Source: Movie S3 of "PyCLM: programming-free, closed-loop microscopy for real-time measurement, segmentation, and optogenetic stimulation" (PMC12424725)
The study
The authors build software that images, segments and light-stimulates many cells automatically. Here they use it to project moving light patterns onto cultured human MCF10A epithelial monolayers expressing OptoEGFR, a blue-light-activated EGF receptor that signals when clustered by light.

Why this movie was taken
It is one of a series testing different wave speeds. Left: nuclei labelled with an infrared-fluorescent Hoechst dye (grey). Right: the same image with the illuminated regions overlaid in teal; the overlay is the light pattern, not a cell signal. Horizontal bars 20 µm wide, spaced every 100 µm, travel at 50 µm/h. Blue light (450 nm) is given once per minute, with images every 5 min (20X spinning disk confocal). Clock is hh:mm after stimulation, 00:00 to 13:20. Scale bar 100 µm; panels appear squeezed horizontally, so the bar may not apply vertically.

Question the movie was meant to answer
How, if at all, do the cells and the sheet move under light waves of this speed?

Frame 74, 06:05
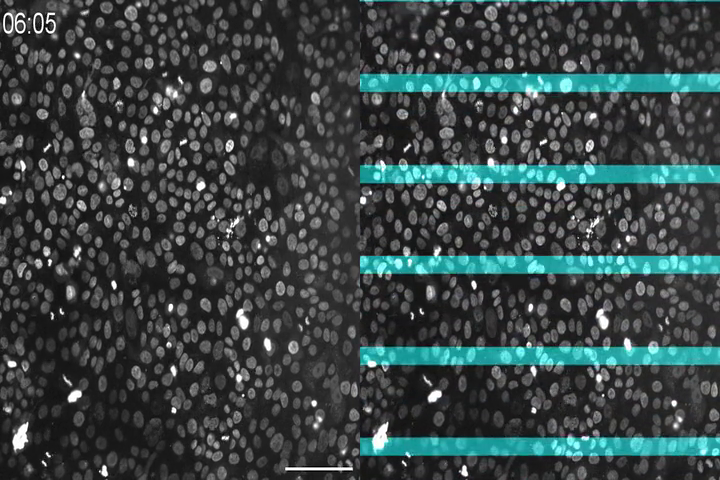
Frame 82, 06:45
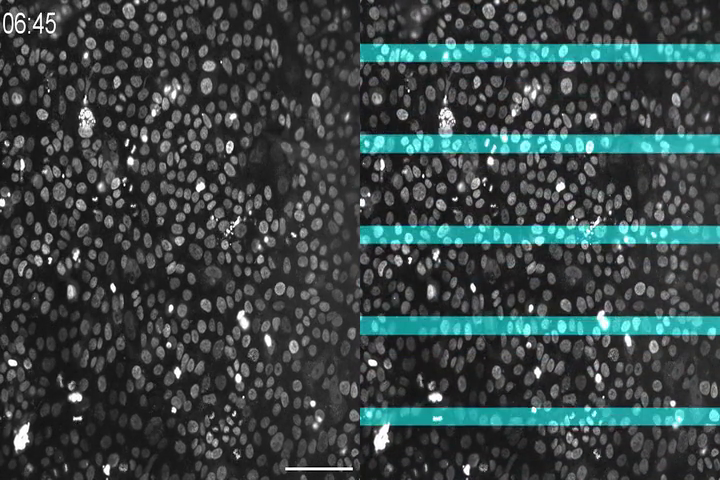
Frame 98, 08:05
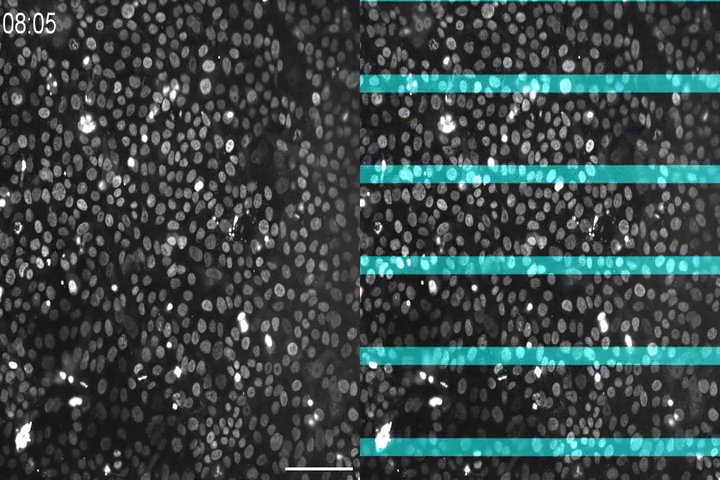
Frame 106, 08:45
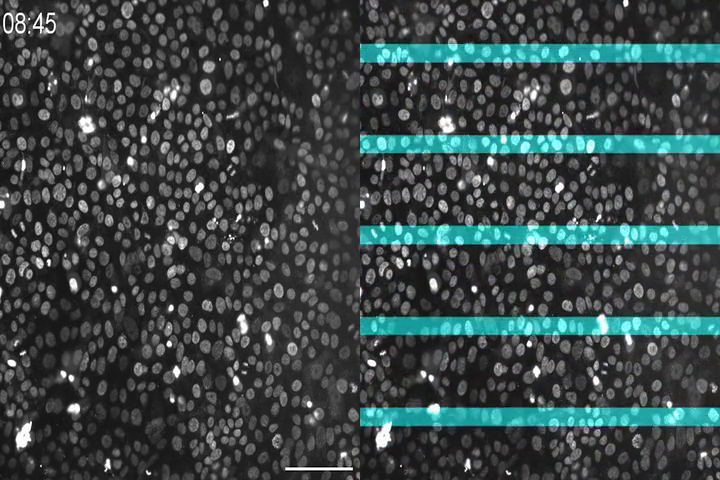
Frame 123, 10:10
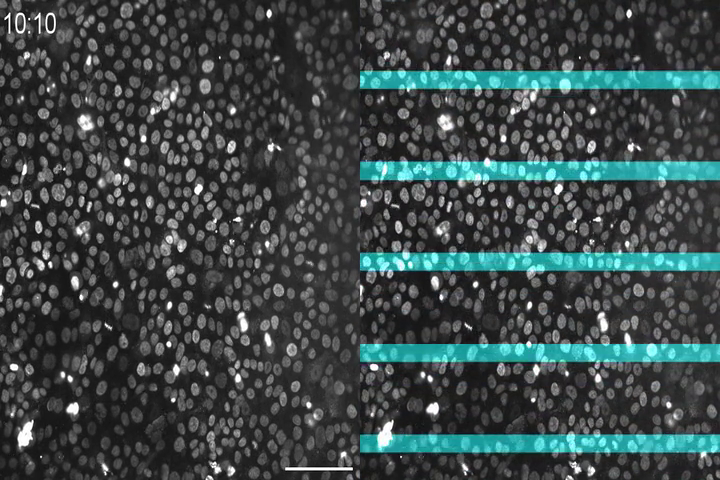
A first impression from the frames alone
Random rearrangement slows with crowding, but the light-locked oscillation does not. Tracking in the notes shows a typical nucleus moving about 6 µm in the first 100 min but only about 2 µm per 100 min after 05:00, while detected nuclei rise from about 590 to 790. Convergence on the bars nevertheless stays near 1-1.5 µm/h on each side to the end. If both motions came from the same crawling machinery, crowding should damp both. Inference: the light response may be a small elastic deformation, such as lit cells contracting or swelling and pulling attached neighbours, rather than crawling. That would also explain why rows return after each pulse. Lower tracking noise in later frames could account for part of the fall in random motion.

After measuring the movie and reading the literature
Sheet quiets down, but light-driven rocking fades less
In one cell sheet filmed for 13 hours, undirected cell motion fell by about 40% while the small back-and-forth motion paced by light bars fell by about 18%; the sister movies do not establish that this is general, and neither crowding nor elastic pulling is shown to be the cause.

First, the limits. The unequal decline is seen in one fast-wave movie. It does not repeat decisively in the three sister movies opened, and no dark, drug or traction control exists, so cause and mechanism are untested.

What is seen. Light bars sweep a starved MCF10A sheet every two hours. Between the first and last pairs of pulse cycles analysed, undirected motion keeps 61% of its speed and the bar-locked motion 82%. The ratio, 1.36, has a block-bootstrap interval of 1.13-1.63 at its widest; locked motion fell less in 9 of 9 large blocks but 12 of 16 smaller ones. So the rocking does slow, but less. Nulls with false or reversed bars are small, 441 of 493 cells late move in the population phase against 249 of 493 in the sideways control, and image correlation agrees. The decline is gradual from the start, and 'rearrangement' overstates it, since over 90% of tracked neighbour pairs are kept per cycle.

Crowding is not established. Nuclei rise 28%, yet at matched local density undirected speed still falls about 35% and locked motion about 17%; the sparsest bin alone allows equal decline. Serum, EGF and insulin were removed three hours before imaging, so spontaneous motility may wane while light keeps supplying receptor signal. That is inference.

Mechanism is mixed. In 6 of 6 cycles nuclei lengthen along the wave axis ahead of each bar and shorten behind it, by 1.6-2.0%, broadly in phase with the strain implied by the motion, with flat nulls. The sheet deforms and largely returns. Forward motion peaks 18-25 min after the bar, which fits a partly elastic response but also signal adaptation. As a general account of the light response, pure elasticity fails: constant light drives inflow of 5-8 µm/h for about ten hours, and slow waves carry the sheet at 4.7 µm/h with an oscillation over three times the equal-strain prediction. At 50 µm/h itself, contraction and brief crawling cannot be separated.

Against generality: S2's interval includes equality, the vortex loses directed and undirected motion in similar proportion, and the constant disc loses directed inflow faster.

The source paper plots the oscillation averaged by phase (Fig. 2, Fig. S1) and attributes it to polarization switching; I found no split over time. Nearest by mechanism is OptoShroom3, where lit MDCK cells reversibly pull neighbours by about a micrometre; jamming with crowding is also known. What remains new is narrow: unequal decline in one sheet, and nuclei strained in step with the wave. The original OptoEGFR paper could not be checked.

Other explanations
1. Purely elastic contraction or swelling of lit cells (first reader), about 15% as sole cause. For: reversible motion, kept neighbours, nuclear strain; forward velocity peaks 18-25 min after the bar centre (15-23 min by image correlation), earlier than the 30+ min expected of a delayed pull toward the bar (inference; signal adaptation could do the same). Against: equal strain at 12 µm/h predicts about 0.4 µm/h, but 1.37 +- 0.12 is seen on 4.7 µm/h net travel (longer illumination per pass could raise the strain). Constant light drives 5-8 µm/h inflow for about 10 h, so the general light response is not only a small elastic strain.

2. One crawling machinery, both motions damped equally, about 20%. For: S4 start-to-end, the 9-12 bin, S2 CI including 1. Against: block CI 1.13-1.63 in this movie.

3. Crowding or jamming as the main cause of the random-motion fall, about 15%. For: nuclei +28%, dense areas slower. Against: the matched-density decline; no independent density control.

4. Artefact, about 5%. Noise bound, near-full-length tracks, image correlation and nulls argue against it.

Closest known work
PMC9474505 (opened passages), nearest for mechanism: OptoShroom3. Lighting a group of MDCK cells moves neighbours toward it and they move back after light off, about 1.3 µm in the adjacent area. Same: small reversible pull by lit cells. Different: Shroom3, apical, inward velocity peak at 2 min, no paced wave or ageing sheet in the passages read.

PMC12424725 (source, opened): same oscillation, no time or density split.

PMC13663687 (opened passages, MDCK): motility falls as sheets crowd and jam. Same: undirected slowing. Different: no paced stimulus in the passages read.

PMC13507329 (opened passages): light-activated layers as actively contracting viscoelastic solids on an elastic foundation; theory, Rho.

PMC10511242, PMC5477492, PMC9577106: abstract openings only.

The original OptoEGFR paper (source ref. 18) was not found by search and not checked. Left as new: only the unequal decline in this one movie, and the wave-locked nuclear strain.

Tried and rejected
Rejected as causes: tracking noise, loss of fast cells, image drift or repeated frames, chance phase-locking, frequency-specific damping.

Tried and came out against the finding: repeat in S2 (CI includes 1), S4 and S1; equal-strain elastic prediction at 12 µm/h; one density bin.

A first image-correlation script crashed and was replaced in a check. S2 nuclear shape is noisy and I draw nothing from it. Cell-level bootstrap CIs treat neighbours as independent; the main comparison was redone with spatial blocks, the matched-density one was not.

